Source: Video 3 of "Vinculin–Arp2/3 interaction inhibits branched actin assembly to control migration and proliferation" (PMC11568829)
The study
Vinculin is a protein of cell adhesions that binds actin filaments and also the Arp2/3 complex, which nucleates branched actin. The authors edit the vinculin gene in MCF10A cells, an immortalized but untransformed human mammary epithelial line, and compare the edited cells with parental cells in assays of protrusion, migration, cell-cell junctions and proliferation.

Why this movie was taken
It belongs to the 2D single-cell migration assay. Cells were seeded sparsely on fibronectin-coated slides one day before imaging. Three panels, left to right: MCF10A (parental); KO (vinculin knock-out; the label does not say which of the two clones); KI (knock-in of the point mutation P878A, which impairs Arp2/3 binding, in both vinculin alleles). Phase contrast, no fluorescent marker; red lines are cell tracks laid over the images. One frame every 5 min, printed clock 0 to 245 min, 50 frames. Scale bar 10 µm.

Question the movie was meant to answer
How do individual cells of each genotype move over time, and do their paths differ between parental, KO and KI cells?

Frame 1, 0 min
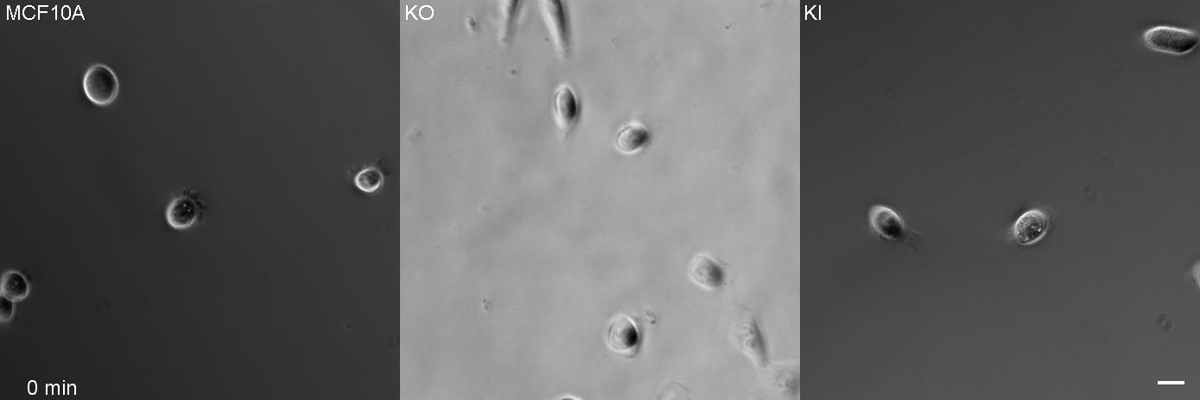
These are mammary epithelial cells that normally live in sheets, here plated so sparsely on fibronectin that most must move without neighbours. In such cells, integrins bind fibronectin, and Arp2/3 nucleates the branched actin that pushes out a lamellipodium. Vinculin is recruited to the integrin adhesions, where it couples them to actin flow and can also bind Arp2/3. The knock-out removes all of vinculin's functions, whereas P878A is meant to impair only the Arp2/3 link, so comparing their paths asks whether that link itself governs how a cell steers and persists. In earlier work on other cells, vinculin-null fibroblasts migrated faster, yet mutating the Arp2/3 site (P876 or P878) reduced spreading and migration [PMC3526775].

At the start, most cells in all three genotypes have a compact, thick body, which gives the bright phase halo; any flat lamella around it would be thin and nearly invisible. One large parental cell is smooth, round and without any fringe, so it may be rounded for mitosis. Some cells are already polarized: the central parental cell carries a dark, ragged fringe on one side only, probably membrane ruffles on a lamellipodium, and one KI cell has a fainter fringe at one end. Two parental cells touch, so they may not move independently. Several KO cells are oval and others elongated, so loss of vinculin has not abolished attachment or shape asymmetry. No tracks exist yet, so speed and persistence cannot be judged, and a few cells per panel can only illustrate a difference.

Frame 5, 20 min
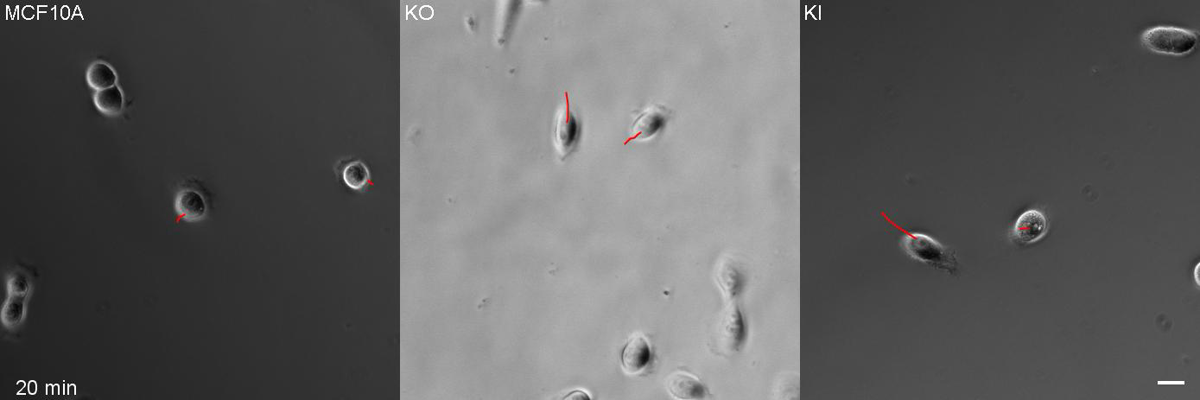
Cells of all three genotypes are migrating, led by the side that protrudes. The KI cell with the fringe at one end has travelled about 16 µm toward it along a nearly straight path, so that fringe was a working lamellipodium. Losing the vinculin–Arp2/3 link has therefore not stopped this cell building a front, probably because the WAVE complex still activates Arp2/3 there. Its KI neighbour barely moves. Two KO cells move 8–12 µm, fairly straight, so adhesions without vinculin still provide traction. The central parental cell creeps only about 4 µm toward its ruffles, and the one near it elongates, then rounds up again. Such variation between cells is too large to rank genotypes yet.

Another KO cell pulls in its long tail between 10 and 20 min and meets a neighbour, so contact may now affect both.

The large round parental cell cleaves in two by 15 min, so its smooth, bright, compact shape was mitotic rounding.

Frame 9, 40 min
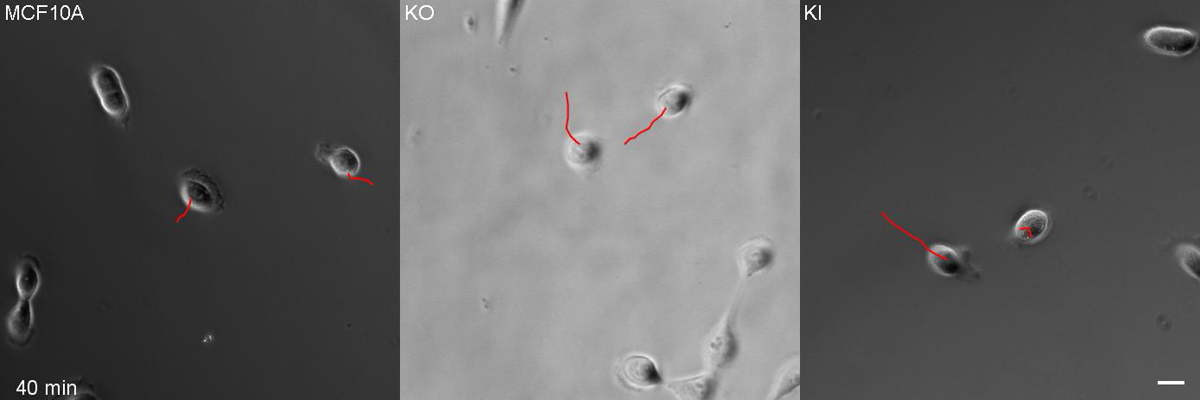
The parental cell that had rounded up repolarizes: by 30 min it pushes a ruffled protrusion from one side, and its body then follows, adding most of its 7–10 µm path. Front assembly comes before translocation here, as expected if branched actin pushes first and adhesions then pull the body. The central parental cell keeps creeping, about 5 µm more.

The straight-moving KI cell keeps its original heading but is already slowing: its body advances about 10 µm, after about 16 µm in the previous 20 min. By 35–40 min a second ruffled lobe rises beside the original front, so protrusion is starting to split between two sites. Its neighbour still stalls. One KO cell continues nearly straight for about 13 µm. The other loses its elongated shape by 30 min and veers, probably because its old front collapsed and a new one formed.

Two touching KO cells pull apart but stay joined by a thinning strand, perhaps a retracting tail or residual contact, so some attachment resists their traction without vinculin.

The parental daughters flatten after division and remain closely apposed. Genotypes still overlap.

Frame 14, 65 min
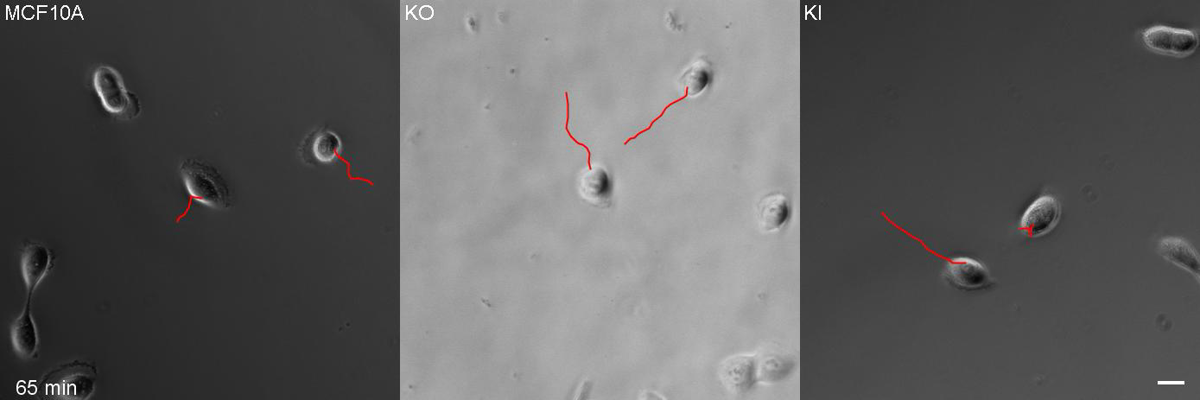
The straight-moving KI cell is losing its single front. Its body still advances about 10 µm in 25 min, but more slowly than at the start, and its path bends as ruffles appear off its old front around 55–60 min. Its front is probably reorganizing, so persistence here was temporary. Its neighbour elongates with little net movement: changing shape is not enough to translocate.

The vinculin-null strand is gone by 45 min. The freed cell rounds, then elongates and moves off, as expected when the last rear attachment yields. Its former partner meets another cell and stays against it. The two tracked KO cells each travel about 12–13 µm, one nearly straight, the other along a curve, so turning does not stop translocation.

The smaller parental cell turns and covers about 9–10 µm, then spreads a broad ruffled margin by 65 min; the central one creeps about 3 µm. One touching parental pair pulls apart but remains linked by a thinning strand, so such tethers are not specific to vinculin loss.

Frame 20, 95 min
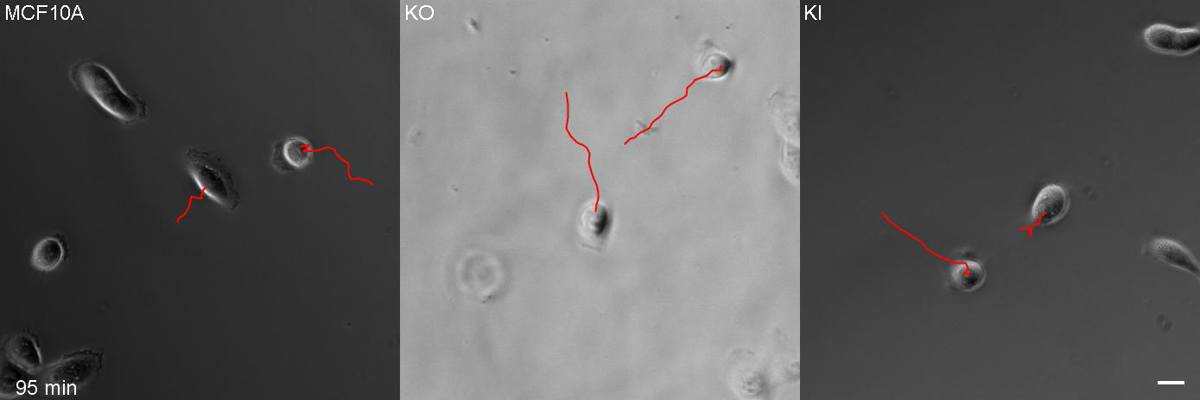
The straight-moving KI cell has lost its single front. It becomes compact and throws ruffles from different sides in turn, while its track hooks and its body gains only about 2 µm in 30 min. Without the vinculin–Arp2/3 link it still makes protrusions, but none dominates, probably because competing fronts cancel one another's traction. This supports the reorganization I proposed, though no new heading has emerged. Its stalled neighbour now becomes pear-shaped and advances about 6–7 µm toward its broader end: polarity can also be gained in this genotype.

One tracked KO cell keeps a steady pace, about 14 µm on a fairly direct path, so vinculin is dispensable for sustained crawling here. The other covers about 10 µm, nearly all of it before 85 min, then stands almost still until 95 min: its front is no longer productive, although no neighbour touches it. A third meets an incoming cell.

The smaller parental cell moves about 11 µm toward its ruffled margin, confirming that margin as its front; the central one still creeps. The parental strand releases between 85 and 90 min, and the upper cell rounds as the vinculin-null cell did, consistent with recoil of tensed cortex. Its former partner joins other cells.

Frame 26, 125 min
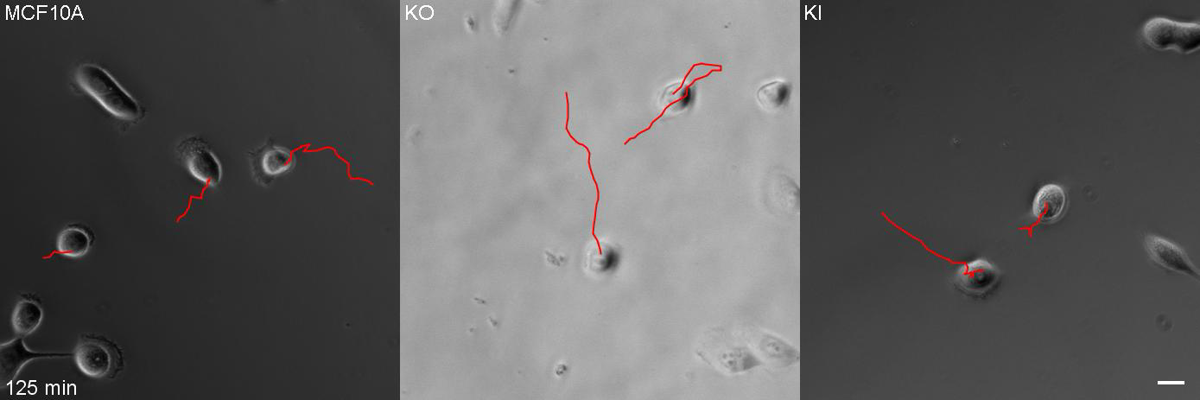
One vinculin-null cell reverses its polarity. It had crawled straight for over an hour and then stood nearly still; from 100 min it turns back. By 105–110 min it elongates across its old heading with a broad, thin margin on its former rear side, then compacts and returns about 20 µm beside its earlier path. No neighbour visibly touches it, so contact is an unlikely trigger; probably a new front at the old rear won out. The pause is short, and the cell comes out of it as fast as before. The other vinculin-null cell continues nearly straight for about 15 µm, so reversal is not obligatory without vinculin.

The formerly straight-moving KI cell still ruffles on changing sides and gains only about 4–5 µm; its neighbour pauses, its body shifting by only about 1 µm.

The parental cell that rounded after its strand released now crawls about 10 µm, so its rounding was transient. The central parental cell draws out a thin tail, then retracts it between 120 and 125 min, bringing its rear toward the ruffled front. A clustered parental cell pulls away by 125 min, leaving a new tether.

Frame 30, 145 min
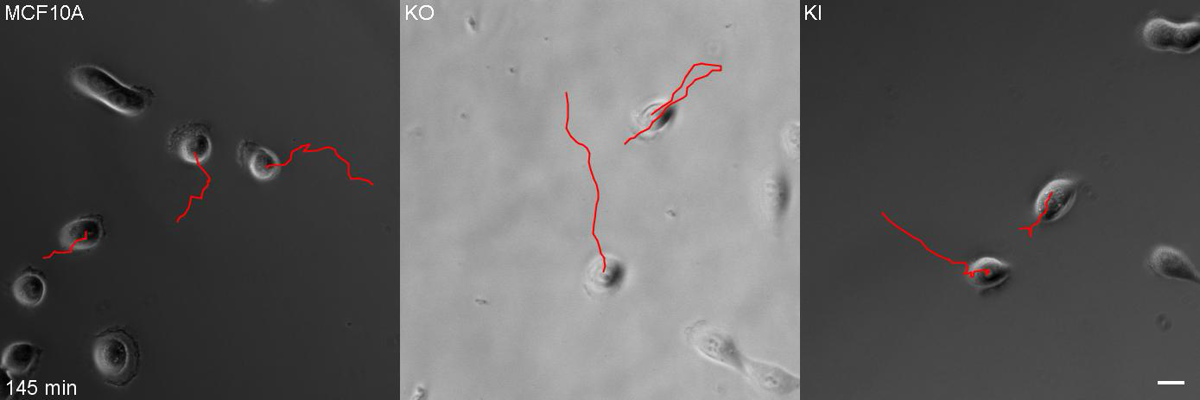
The parental cells show how the rear limits a moving cell. The tether seen at 125 min thins by 130 and is gone by 135 min. As it yields, the freed cell makes most of its roughly 8 µm advance toward its ruffled lamella, then slows while the ruffles persist. The front was therefore already active, and rear attachment probably held the body back. Its former partner rounds, then ruffles on one side by 145 min. The central parental cell likewise rounds into its front after losing its tail, then nearly stops; part of its track's jump is the rear catching up.

The reversed vinculin-null cell keeps its new heading for about 11 µm more and is now about 14 µm short of its starting point, so the reversal established a stable front. The straight-moving one slows to about 6–7 µm without turning.

The formerly straight KI cell throws ruffles on different sides around 130 min, becomes spindle-shaped and gains only about 2–4 µm; its neighbour elongates and advances a similar 2–4 µm. These two KI cells remain slow, but the earlier fast run argues against a fixed inability to move.

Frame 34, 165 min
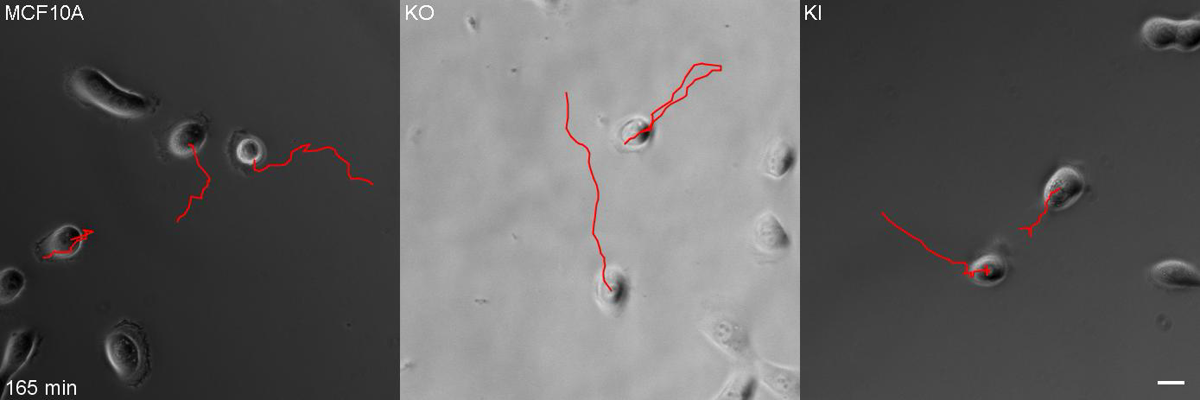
Reversal of polarity is not unique to the vinculin-null cells. The tracked parental cell that lost its strand at 85–90 min rounds at 150 min and spreads again by 155. It then turns back, travelling about 9–10 µm along its own path, with a ruffled margin on its former rear side, where ruffles were already faintly visible at 140 min. Its old front probably collapsed when the cell contracted, letting the one behind take over. The other parental cell, whose tether broke at 130–135 min, does not reverse: it keeps its broad lamella on the same side and creeps about 5 µm.

The reversed vinculin-null cell keeps its new heading for about 8–10 µm behind its thin margin, and the straighter one gains about 7 µm, so both fronts remain productive. Two other vinculin-null cells stay joined until 160 min, narrow to a waist and are apart by 165, when the lower one shortens. Its earlier ruffles faced away from its partner, so traction plausibly broke a weak contact.

The formerly straight KI cell still ruffles on changing sides with almost no net movement, while its neighbour advances about 5 µm toward its broader, ruffled end. Within this genotype, having one dominant front again goes with displacement.

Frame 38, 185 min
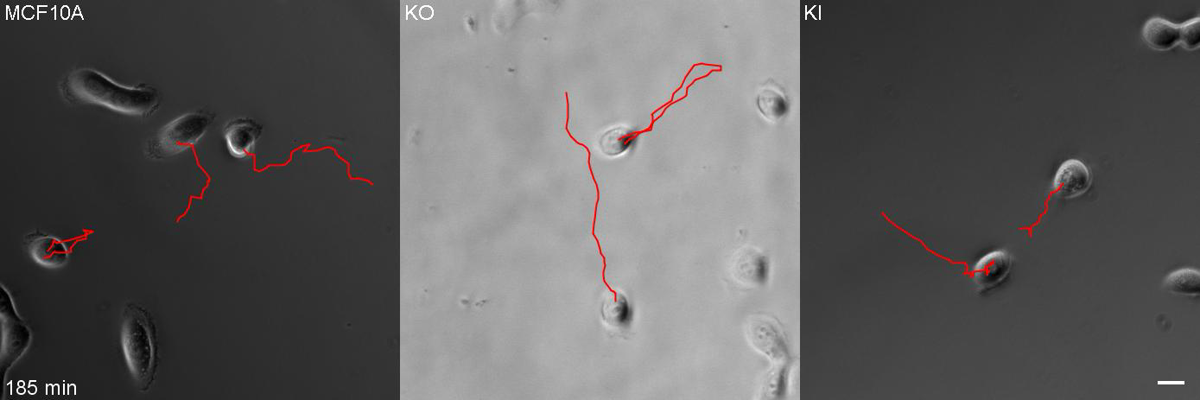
Separation frees the two vinculin-null cells that had held each other. Since parting they have moved in opposite directions, the upper about 20 µm and the lower about 15 µm, so each had a working front and the contact was probably restraining them. Repolarization away from contact, as in contact inhibition of locomotion, is also possible. The lower one stretches across its path behind a broad margin, then retracts its narrow rear between 180 and 185 min, when its body jumps forward: rear release again sets the timing without vinculin.

The reversed vinculin-null cell extends a wide lamella by 180 min and loses most of it by 185. Its body still gains about 8 µm, so the small hook in its track is more likely point placement than a second reversal.

The smaller parental cell moves its front before meeting anyone. Its ruffles faced the central cell at 165–170 min, swing over the top by 175 and lie on the far side by 180–185, with clear space still between the two. The central cell now bears fringes at both ends. The reversed parental cell keeps its new heading for about 7–8 µm despite becoming rounder.

The formerly straight KI cell ruffles toward its neighbour at 175 min, then on the opposite side at 180, and hardly moves; that neighbour creeps about 4 µm. The KI pattern of competing fronts persists, but in one cell.

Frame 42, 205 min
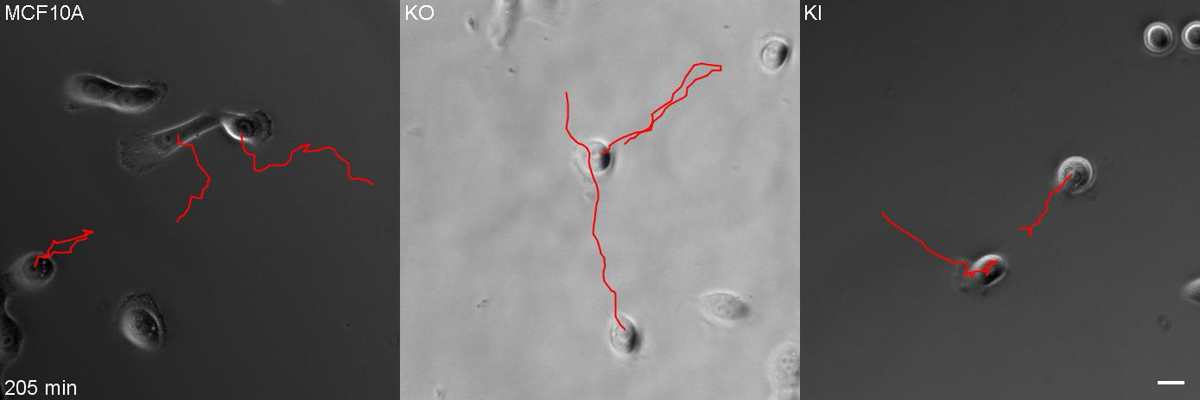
The two tracked parental cells meet with their fronts already pointing apart. They are still separated at 190 min and touch by 195, when the central cell's inner end reaches its neighbour. The smaller cell's ruffles had already swung to its far side, and the central cell already had a fringe facing away, so visible contact did not start this repolarization, although very thin processes could have met earlier. After contact both outward fronts enlarge: the central cell spreads a broad lamella and stretches into a narrow link with its partner. Contact inhibition of locomotion may thus reinforce the polarity, while traction pulls on a junction that holds, so neither body moves far. The reversed parental cell gains about 8 µm and reaches neighbours ahead of it.

The reversed vinculin-null cell goes about 9 µm, past its starting point, and the straighter one about 10–11 µm. The lower cell freed from its partner moves about 18 µm while turning, so vinculin-null fronts can steer without stalling.

The formerly straight KI cell protrudes toward its neighbour at 190 min, loses that by 195, then ruffles elsewhere with no net gain; the neighbour creeps only about 2 µm. A joined KI pair pulls in, and both cells become separate, bright, smooth spheres by 205 min, as cells do on entering mitosis; no cleavage is seen yet.

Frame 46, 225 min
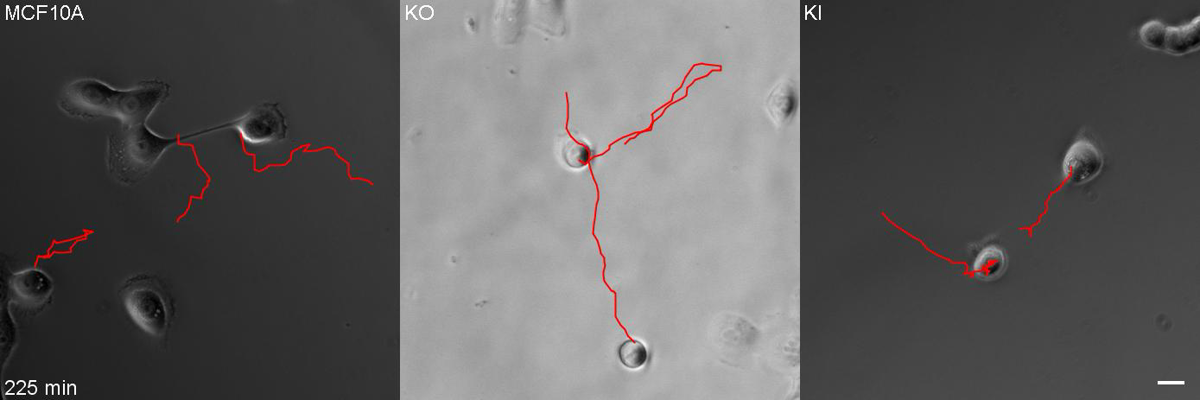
The parental contact yields along a tether as both cells pull away from it. The central cell crawls behind its broad lamella, and its link to the smaller cell narrows from a thick neck to a thin strand by 220 min. By then its leading side meets the two apposed daughters of the earlier division and stays joined to them, so new adhesion can form while the old one still holds. The smaller cell shifts a few µm the other way, keeping its far ruffles. The reversed parental cell stays attached to the neighbours it reached. Parental tracks no longer follow these bodies and so understate the motion.

The reversed vinculin-null cell gains about 8–9 µm and the straighter one about 7 µm, then both become compact and round, losing their visible margins. Transient contraction or mitotic entry could explain this. An untracked vinculin-null cell travels fast while turning.

The rounded KI cells were in mitosis. By 210 min one sphere is replaced by two bodies of about two-thirds its diameter, and by 215 the other seems to have cleaved too, though it lies partly out of view. The products then spread against one another, so P878A vinculin permits division. The formerly straight KI cell protrudes toward its neighbour at 210 min, then on another side by 215, again without net gain; the neighbour moves about 5–6 µm.

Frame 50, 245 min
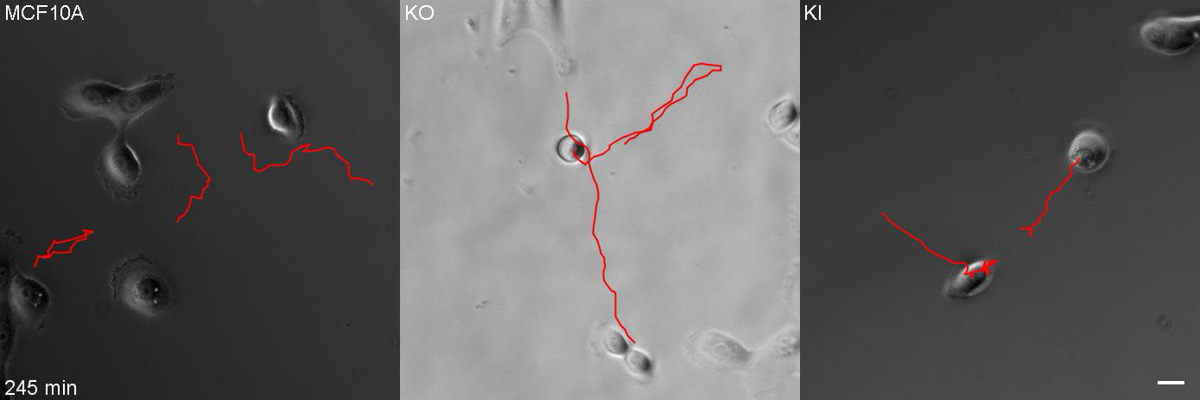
The straighter vinculin-null cell was rounding for mitosis: it is still round at 230 min and cleaved by 235, so vinculin is not required for it to divide. Its daughters begin to lose their rounded form while staying together. The reversed cell stays round and nearly still for 20 min, so mitosis is plausible there too, but no cleavage is seen.

The parental tether survives to 230 min and is gone by 235. The smaller cell then rounds, probably as stored tension is released, but keeps its far ruffles. The central cell narrows and pulls from the pair it had joined, thinning a new neck behind a ruffled front.

The formerly straight KI cell elongates and shifts about 8 µm away from its neighbour, toward ruffles visible at 230 min, so one front may be winning at last. The neighbour gains about 4–5 µm.

Overall, the two tracked vinculin-null cells travel farthest along their paths, while KI and parental displacements overlap. This is illustrative, with so few cells and with contacts and divisions intervening.

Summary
A mammary epithelial cell migrates when one ruffled front dominates and its rear lets go; movement fails or turns when fronts compete, contacts hold or the cell rounds. All three genotypes build working fronts. One KI cell crawled straight but ever more slowly, its front splitting from 35–40 min; after 65 min it ruffled on changing sides with little net gain until about 225–245 min, while its neighbour gained polarity and crept in bouts. One vinculin-null cell kept nearly one heading until about 220 min, then divided by 235; another paused at 85–95 min, reversed and held its new heading. Parental cells followed more winding paths. The one freed from a strand at 85–90 min reversed at 150–165 min; the smaller one moved its ruffles away from the central cell at 170–185 min, before they touched at about 195 min. Rear attachments and intercellular strands repeatedly restrained parental and vinculin-null cells, whose release (45, 85–90, 130–135 and 185 min) brought body advance or rounding. Cells of all three genotypes divided (parental 15, KI 210–215, vinculin-null 235 min). Vinculin–Arp2/3 binding would be expected to tune such fronts, but phase contrast shows neither molecule.

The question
The movie answers partly. It shows how individual cells move, but not a reliable genotype difference. By 245 min the straighter vinculin-null cell had gone roughly 100 µm, almost directly; the reversed one had a slightly longer path, about 115 µm, but ended only about 20–25 µm from its start (compare 65, 145 and 245 min). KI cells ended about 35–40 µm from their starts, one after an early run and long dithering, the other fairly straight. Of the parental cells, the central one ended about 30 µm away; the smaller had a path of about 60–65 µm and lay about 50 µm from its start before contact, then was drawn back to about 40; a third, tracked later, looped back and joined neighbours. By 190 min the vinculin-null paths were already about 80–90 µm. Vinculin loss therefore looks faster here, as reported for vinculin-null fibroblasts [PMC3526775], whereas KI and parental cells overlap. Two or three cells each, unequal tracking and parental tracks stopping around contact prevent firm conclusions about speed or persistence.

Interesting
1. One KI cell switches from a single front to competing fronts (from 35–40 min, fully by 70, until about 225). Weakened vinculin–Arp2/3 binding might impair front selection, and mutating this site reduced migration in earlier work [PMC3526775], but its neighbour does not show this. Confidence is low for a genotype effect. Test: image an Arp2/3 or WAVE reporter in many KI and parental cells, counting simultaneous fronts.

2. Vinculin-null cells crawl far, and one reverses after a pause of only about 10–15 min, without visible contact. Weaker adhesion coupling could speed adhesion turnover and rear release. The movement is clear; the mechanism is speculative. Test: measure adhesion lifetime and traction force, then rescue with wild-type or actin-binding-deficient vinculin.

3. Two parental cells point their fronts apart before they visibly touch, enlarge those fronts after contact, yet stay linked by a strand until 230–235 min; the central cell also joins other cells by 220 min. Epithelial junctions may hold while opposed traction, perhaps reinforced by contact inhibition, drives cells apart. Confidence is moderate that repolarization came first, low for junction identity and for unseen thin contacts. Test: image E-cadherin, membrane and Rac activity in approaching pairs of each genotype, with cadherin blocked.

